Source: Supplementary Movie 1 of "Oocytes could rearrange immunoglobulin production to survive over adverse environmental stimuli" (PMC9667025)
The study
The authors study immunoglobulin G (IgG) in fully grown mouse oocytes, isolated from three-week-old females, freed of cumulus cells and cultured in maturation medium. They test how IgG responds to stimuli such as LPS, CSF1, viral single-stranded RNA and E. coli bacteria, and whether it matters to the oocyte.

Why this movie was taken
It belongs to the bacterial-challenge experiments, in which live E. coli are added to the culture medium. According to the text, Cy2-conjugated donkey anti-mouse IgG was injected into oocytes to follow IgG live. Four panels, two rows: left, transmitted-light view; right, fluorescence shown in red, presumably the Cy2-labelled antibody. Each row shows a different oocyte. The rows are unlabelled; one is probably an untreated control and the other E. coli-treated, but which is which is not stated. Interval 15 min; no clock or scale bar is visible. The file has 97 frames, only about 29 distinct, so many repeat.

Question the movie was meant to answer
Does the amount or distribution of the labelled IgG signal change over time in oocytes exposed to E. coli, and if so, where?

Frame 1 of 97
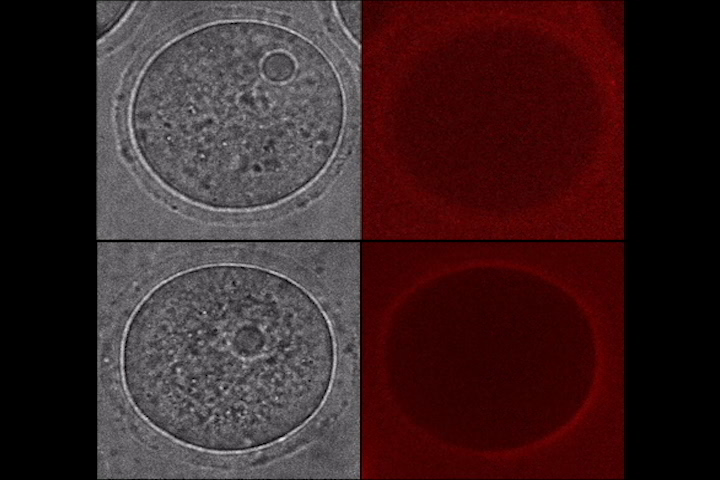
Each row shows a fully grown mouse oocyte stripped of its cumulus cells, so the plasma membrane faces the culture medium across only the perivitelline space and the zona pellucida, its glycoprotein coat. Such cells wait in prophase I with an intact nucleus, the germinal vesicle; in maturation medium they normally break it down within a few hours, build a spindle and extrude a polar body. The experiment asks whether IgG inside or around the oocyte is redistributed when live E. coli are present, using a Cy2 anti-mouse IgG antibody as the tracer.

Both oocytes appear still arrested. Each retains a smooth sphere amid granular, organelle-rich cytoplasm, probably the large nucleolus, since it is small for a whole germinal vesicle; neither has a polar body. Their membranes are smooth and unbroken.

The tracer signal is weak and lower in the ooplasm than outside, which is unexpected if injected antibody had filled the cell. The upper oocyte has a diffuse halo in the zona region, the lower a thin rim at its surface. Label in the medium or held in the zona, or background fluorescence, could explain this. No bacteria can be identified with confidence, so the frame does not reveal which oocyte is challenged.

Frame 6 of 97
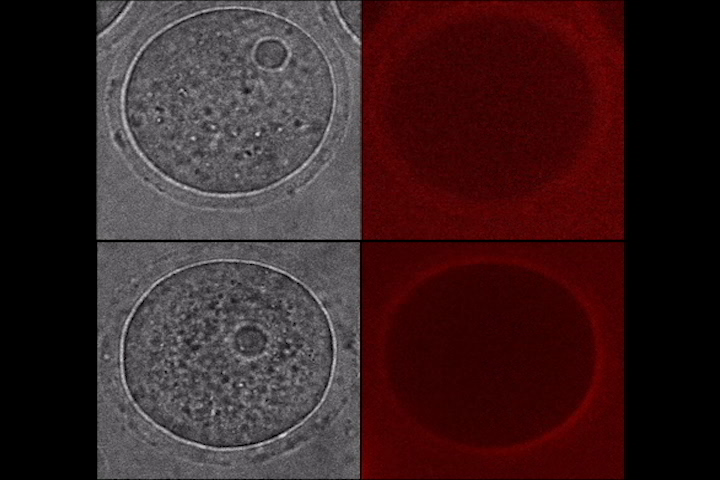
Both oocytes remain in prophase arrest with their nuclei apparently intact. The sphere taken as the nucleolus is still sharply outlined in each, and a nucleolus normally disperses around germinal vesicle breakdown. Only one new time point separates these images, probably about 15 minutes, so no meiotic step need be visible yet.

The cytoplasm is not static. Some granules in the upper oocyte keep their places relative to the nucleolus while others have rearranged, and the dark cluster beside it is gone. The lower cell's granules are also reshuffled. In mouse oocytes, actin- and myosin-driven vesicle movement stirs organelles this way, but a slight change of focus could contribute.

The tracer has neither visibly increased nor entered the ooplasm. The upper oocyte shifted together with its zona, and the halo moved with them, which favours label or autofluorescence associated with the oocyte's coat over uneven background. The lower rim is unchanged. So far, neither cell shows an IgG response.

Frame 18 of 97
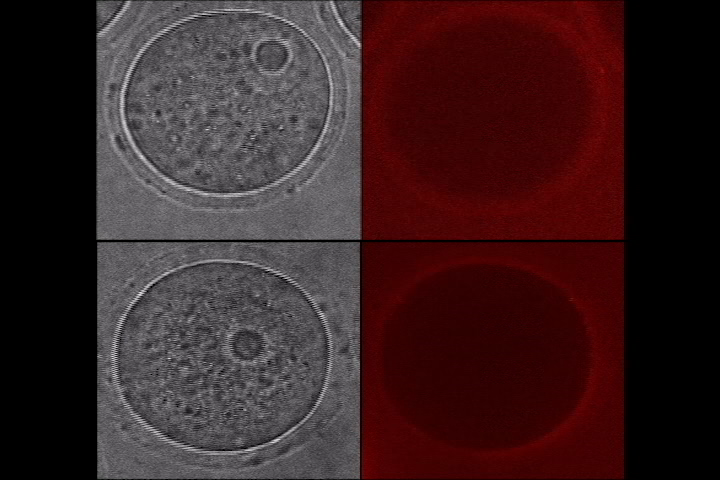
Both oocytes stay in prophase arrest: each still holds a sharply bounded nucleolus and neither has a polar body. Three to four sampling intervals have passed since the start, roughly 45 to 60 minutes, so the delay is still compatible with normal maturation and is not evidence of damage by bacteria. The membranes remain continuous.

The cytoplasm keeps remixing. Granules in both cells change neighbours at each time point, while the nucleolus only drifts slightly in its cell, as expected if motor-driven stirring moves organelles around a nucleus held in place. The current image blends two moments, so its finer, smoother granularity should not be read as organelle dispersal.

The tracer still does not accumulate in the ooplasm, and the lower oocyte's surface rim has become slightly fainter. A tiny bright point has now appeared on that rim, at the oolemma on the shoulder nearest the nucleolus; it could be a labelled aggregate, a bacterium or a first cluster of IgG, and one point is too little to call a response. The upper oocyte's bright point is different: it lies farther out, in the zona region, and a similar one was there at the start, so it is probably label or debris held in the coat.

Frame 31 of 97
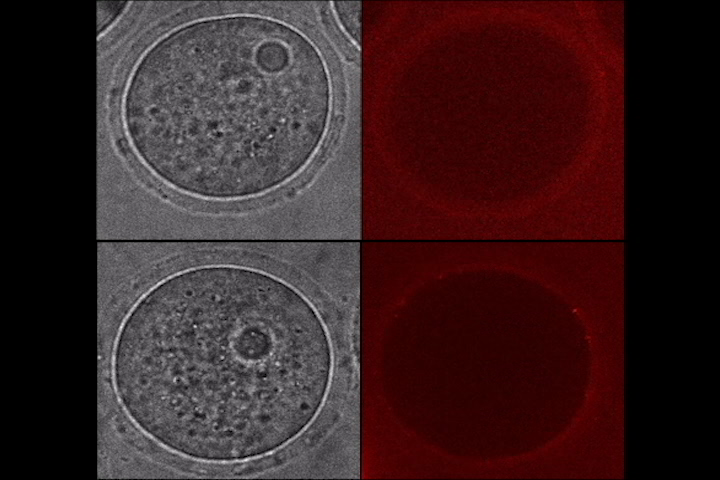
The lower oocyte begins to gather tracer into discrete spots at its surface. The single point noted before persists and brightens, and others join it along the same stretch of the margin and on the opposite shoulder. They appear over about four sampling intervals, roughly an hour, and several stay near the same site, so they are unlikely to be noise. Because they lie on the ooplasm's edge, they could be IgG clustering in the membrane or cortex, or antibody on aggregates or bacteria in the perivitelline space. Meanwhile the diffuse rim weakens, by roughly a quarter relative to the medium, and the ooplasm stays dark, so label is being patterned locally rather than total IgG clearly rising. The upper oocyte keeps only its faint coat point and halo. This asymmetry would fit the lower cell being the challenged one, but does not prove it.

Both oocytes still keep their nucleolus and lack a polar body. The lower nucleolus is speckled, which overlying granules or focus could explain, and has drifted some 3 to 4 micrometres away from the cell's middle, probably with its nucleus; its persistence argues against completed germinal vesicle breakdown. Granules continue to be stirred.

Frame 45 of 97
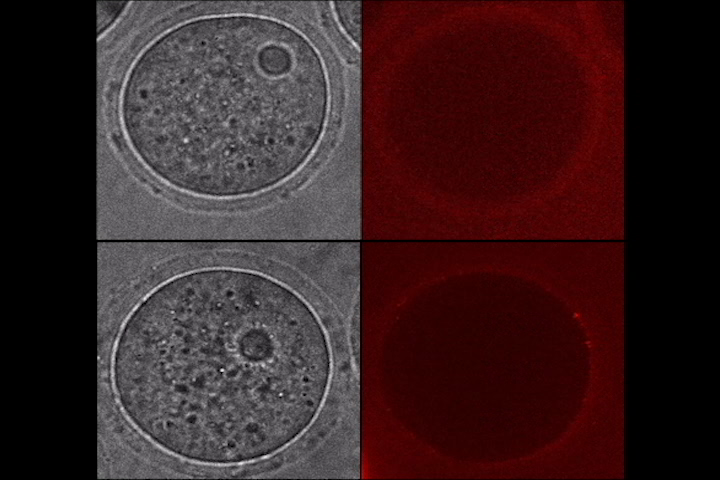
The lower oocyte mostly concentrates tracer at the surface sites it already had. The pair of spots on the shoulder nearest the nucleolus stays at the same sites for about 45 minutes and brightens by nearly half, with a weaker point now visible between them, while those on the opposite shoulder stay faint. Such anchoring would suit antibody-bound IgG trapped in the cortex or membrane, but equally label stuck to aggregates or bacteria against the oocyte. The ooplasm remains dark and the rim does not strengthen, so nothing shows IgG being made or imported in bulk. The upper oocyte's point in the zona region has nearly faded, and nothing gathers at its oolemma.

Both oocytes still hold their nucleolus, about two and a half hours into the movie, when many mouse oocytes released from inhibition would have broken down the germinal vesicle. Because both lag, bacteria alone need not be the cause; an arresting agent, injection or imaging stress are possible. The lower nucleolus looks less speckled, which supports overlying granules that stirring or focus has since displaced.

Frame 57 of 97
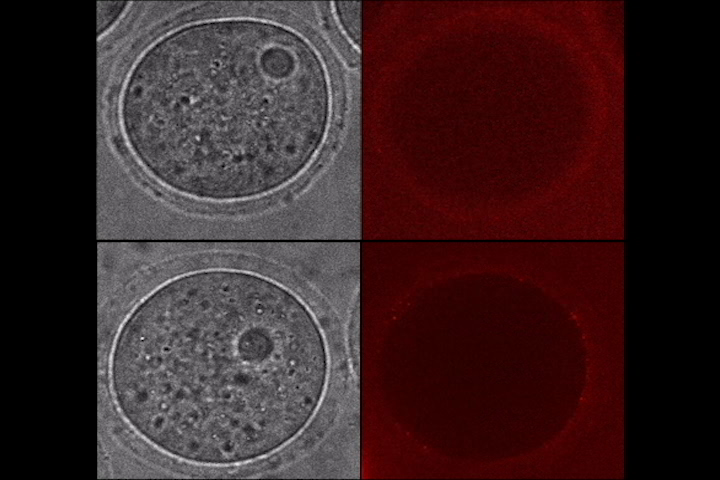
The lower oocyte now carries tracer spots at more sites around its surface. The shoulder nearest the nucleolus keeps its cluster, although its brightest point has lost about half its contrast and sits among several weaker ones; the opposite shoulder's spots are clearer, new single points mark the nucleolus-side flank and the crown, and fainter ones dot the margin farther down. New sites with a dimming old one suggest gradual recruitment or turnover of IgG-bound label at the cortex or membrane, but antibody on particles against the surface, or small focus shifts, could look similar. The ooplasm stays dark, so bulk uptake or synthesis remains unsupported.

Blurred dark bodies come and go around the lower oocyte's coat, whereas the medium beside the upper one is clean and its coat carries only fixed granules. The drifting bodies may be bacteria or debris, modestly favouring the lower cell as the challenged one. The upper oocyte's halo shows no comparable spots.

Both cells keep stirring their granules and retain the nucleolus at just over three hours, so arrest persists without visible membrane damage.

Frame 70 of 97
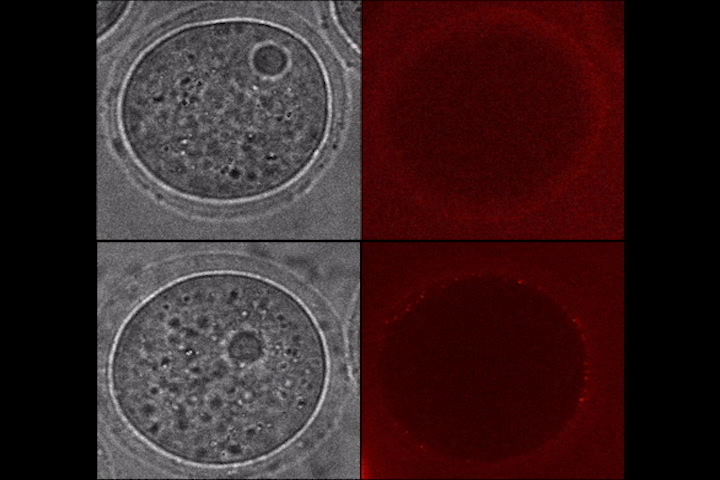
The lower oocyte is now building a more continuous string of tracer spots around its surface. Over roughly 45 minutes, the flank below the nucleolus-side shoulder develops a row of closely spaced points, one persistently bright; the crown point doubles in contrast, and the opposite shoulder's scattered spots extend into a chain. This progressive spread strengthens the case for gradual recruitment, probably of antibody-bound IgG into membrane or cortical clusters. The spots follow the oolemma rather than the outer zona, which weakens the idea of label on bacteria adhering to the coat, although particles or aggregates in the narrow perivitelline space remain possible. The ooplasm stays dark, so the change remains confined to the surface.

The upper oocyte keeps its diffuse halo without comparable spots. Dark bodies still drift around only the lower cell's coat, further favouring it as the challenged one.

Both cells continue stirring their granules and retain a nucleolus and smooth membrane at about four hours, so the clustering accompanies neither resumed meiosis nor visible lysis.

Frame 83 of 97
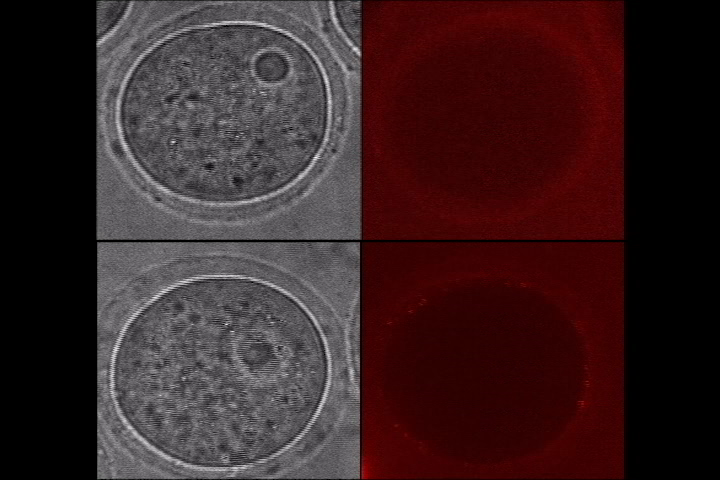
The lower oocyte mostly maintains its surface clusters rather than building many new ones. Over about 40 minutes, the chain on the shoulder away from the nucleolus keeps its sites and brightens a little. The crown point gains a neighbour, the bright flank cluster persists while the point next to it brightens, and the shoulder nearest the nucleolus fades. Because the granules beneath keep being stirred while these sites hold, the label is probably anchored at the membrane or cortex, or stuck against it, rather than carried in moving vesicles. The current image blends two moments, so its doubled spots are not new clusters. The ooplasm stays dark. The upper oocyte still shows its halo, with one isolated faint point just inside its crown margin and another in its coat, but no chain or cluster.

The lower nucleolus has drifted a few micrometres toward the nearer flank relative to its cell, and an adjacent granule keeps its place beside it, probably caught near the nuclear envelope. Stirring or focus could explain the drift. Both nucleoli persist at about four and a half hours, so arrest continues; the membranes remain continuous, giving no sign of lysis.

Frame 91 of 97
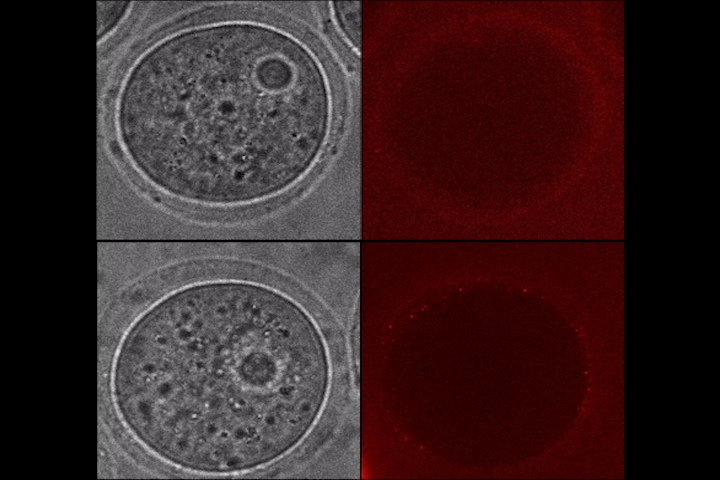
The lower oocyte keeps tracer at most of its surface sites, but the pattern is turning over rather than growing. Over roughly 40 minutes, the chain on the shoulder away from the nucleolus and the crown points hold their places, while the brightest flank cluster fades to about a third, leaving weak, separate points there. Local loss beside stable neighbours would suit dispersal or internalisation of antibody-bound IgG clusters, but no labelled vesicles appear inside; slow movement out of focus or bleaching could also dim them. At the crown the diffuse label now peaks a micrometre or two outside the oolemma, while the clusters stay on the ooplasm's edge, so the diffuse signal probably sits in the perivitelline space or zona and the clusters on the cell. The ooplasm stays dark, and the upper oocyte still shows essentially only its halo.

Both nucleoli shift a few micrometres toward the middle relative to their cell outlines. In other mouse oocytes, actin-driven vesicle activity centres the nucleus [PMC7054987], so this is probably whole-nucleus drift, although a nucleolus can also move within it; the lower one is still farther from the middle than at the start. Granules overlying the lower nucleolus clear away, leaving it sharply outlined. Arrest therefore continues at just over five hours, without visible lysis.

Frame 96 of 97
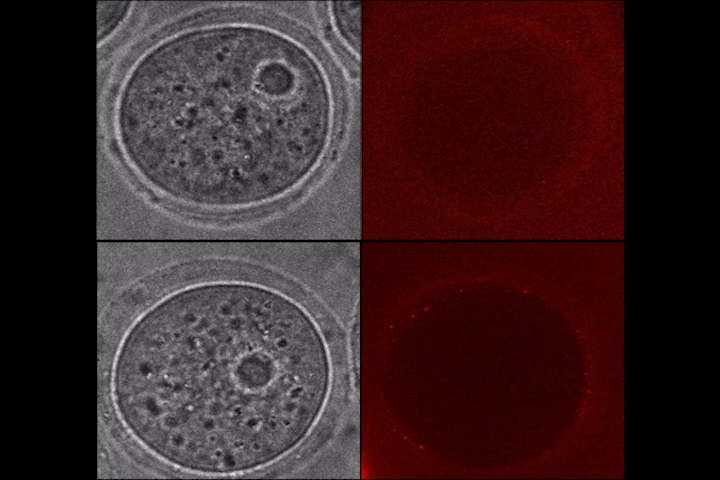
The lower oocyte ends the movie with its surface clusters still being remodelled, not built up further. In one 15-minute step, the chain on the shoulder away from the nucleolus keeps its sites, but one point brightens while its neighbour and the crown points dim slightly. A pair on the margin farther down that side brightens, and the nucleolus-side flank keeps only weaker points. This unequal change would fit local gain and loss of antibody-bound IgG at the oolemma or cortex, though slight refocusing could contribute. The upper oocyte's halo becomes less distinct as its focus shifts, and no chain of surface spots forms.

Over about five and a half hours, then, tracer redistributed into surface clusters in one oocyte, probably the challenged one, without filling the ooplasm. One cell per condition, and a tracer brighter outside than inside, cannot separate the oocyte's own IgG from label trapped in the perivitelline space.

Both cells still stir their granules, which have become coarser since the start, perhaps by organelle clustering or a different focal level, and keep their nucleoli, so they finish apparently arrested and unlysed.

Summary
Fully grown mouse oocytes wait in prophase I with an intact germinal vesicle, separated from the medium by the oolemma, perivitelline space and zona pellucida. Both oocytes here apparently remain arrested for about five and a half hours: each keeps its prominent nucleolus, and no polar body appears. Their granules keep changing neighbours, as expected from the actin-driven stirring known in mouse oocytes, and the membranes stay continuous.

The anti-mouse IgG tracer is initially diffuse around both cells and dimmer in the ooplasm. In the lower oocyte, one surface point appears by about one hour, a few by two, about seven distinct ones by three and a quarter, and eight to ten around much of the margin from four hours on. Some sites then persist while others fade, through the end. The upper oocyte keeps a weak halo with a few isolated faint points, mostly in its coat, and never forms chains of surface clusters. The lower cell therefore redistributes label locally, probably by trapping antibody-bound IgG at its membrane or cortex, without visible filling of the ooplasm or lysis.

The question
The movie answers partly. The label's distribution changes in one oocyte: the lower cell's smooth rim (frames 1 and 18) gives way to surface points (frames 31 and 57), which become chains (frames 70 and 83) and persist unevenly (frame 96). The upper cell shows no comparable change. The authors' legend describes aggregates increasing across the membrane from its inner to its outer side after E. coli; the increase in aggregates is visible up to about four hours, but the points stay at the ooplasm's edge and no inside-to-outside passage is resolved. A rise in total IgG is not shown, because the ooplasm stays dark and the diffuse rim weakens. Drifting blurred bodies around only the lower oocyte suggest that it met the E. coli, but the rows are unlabelled and each has one cell. The images cannot distinguish oocyte IgG from antibody trapped on aggregates or bacteria in the perivitelline space.

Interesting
The lower oocyte's diffuse rim loses about half its excess over the medium as clusters appear, and by the end its remainder at the crown lies just outside the oolemma while the clusters stay on the cell's edge. Divalent antibody may be crosslinking surface IgG into patches, or rim label in the perivitelline space may simply bleach, diffuse or leave focus; the optical section does drift slightly. I am fairly sure of the sequence, unsure of the cause. Compare labelled Fab fragments, a non-specific antibody and z-stacks, with and without bacteria.

The tracer stays dimmer inside than outside, although it was reportedly injected. It may have leaked into the perivitelline space, or the outer signal may be medium background. I am confident of the contrast, not its origin. Co-inject a dextran, image uninjected cells and add a membrane marker.

Both oocytes apparently stay in prophase. The lower nucleolus first drifts outward by about 5 micrometres between one and three hours, and both move slightly toward the cell middle in the last half hour, so net centring is not shown. Handling, light or an inhibitor could maintain arrest while cytoplasmic activity repositions the nuclei. Persistence is fairly certain; nuclear movement is tentative, since focus and drift within the nucleus could mimic it. Image chromatin and nuclear envelope with reduced light, with and without inhibitor, and perturb actin.

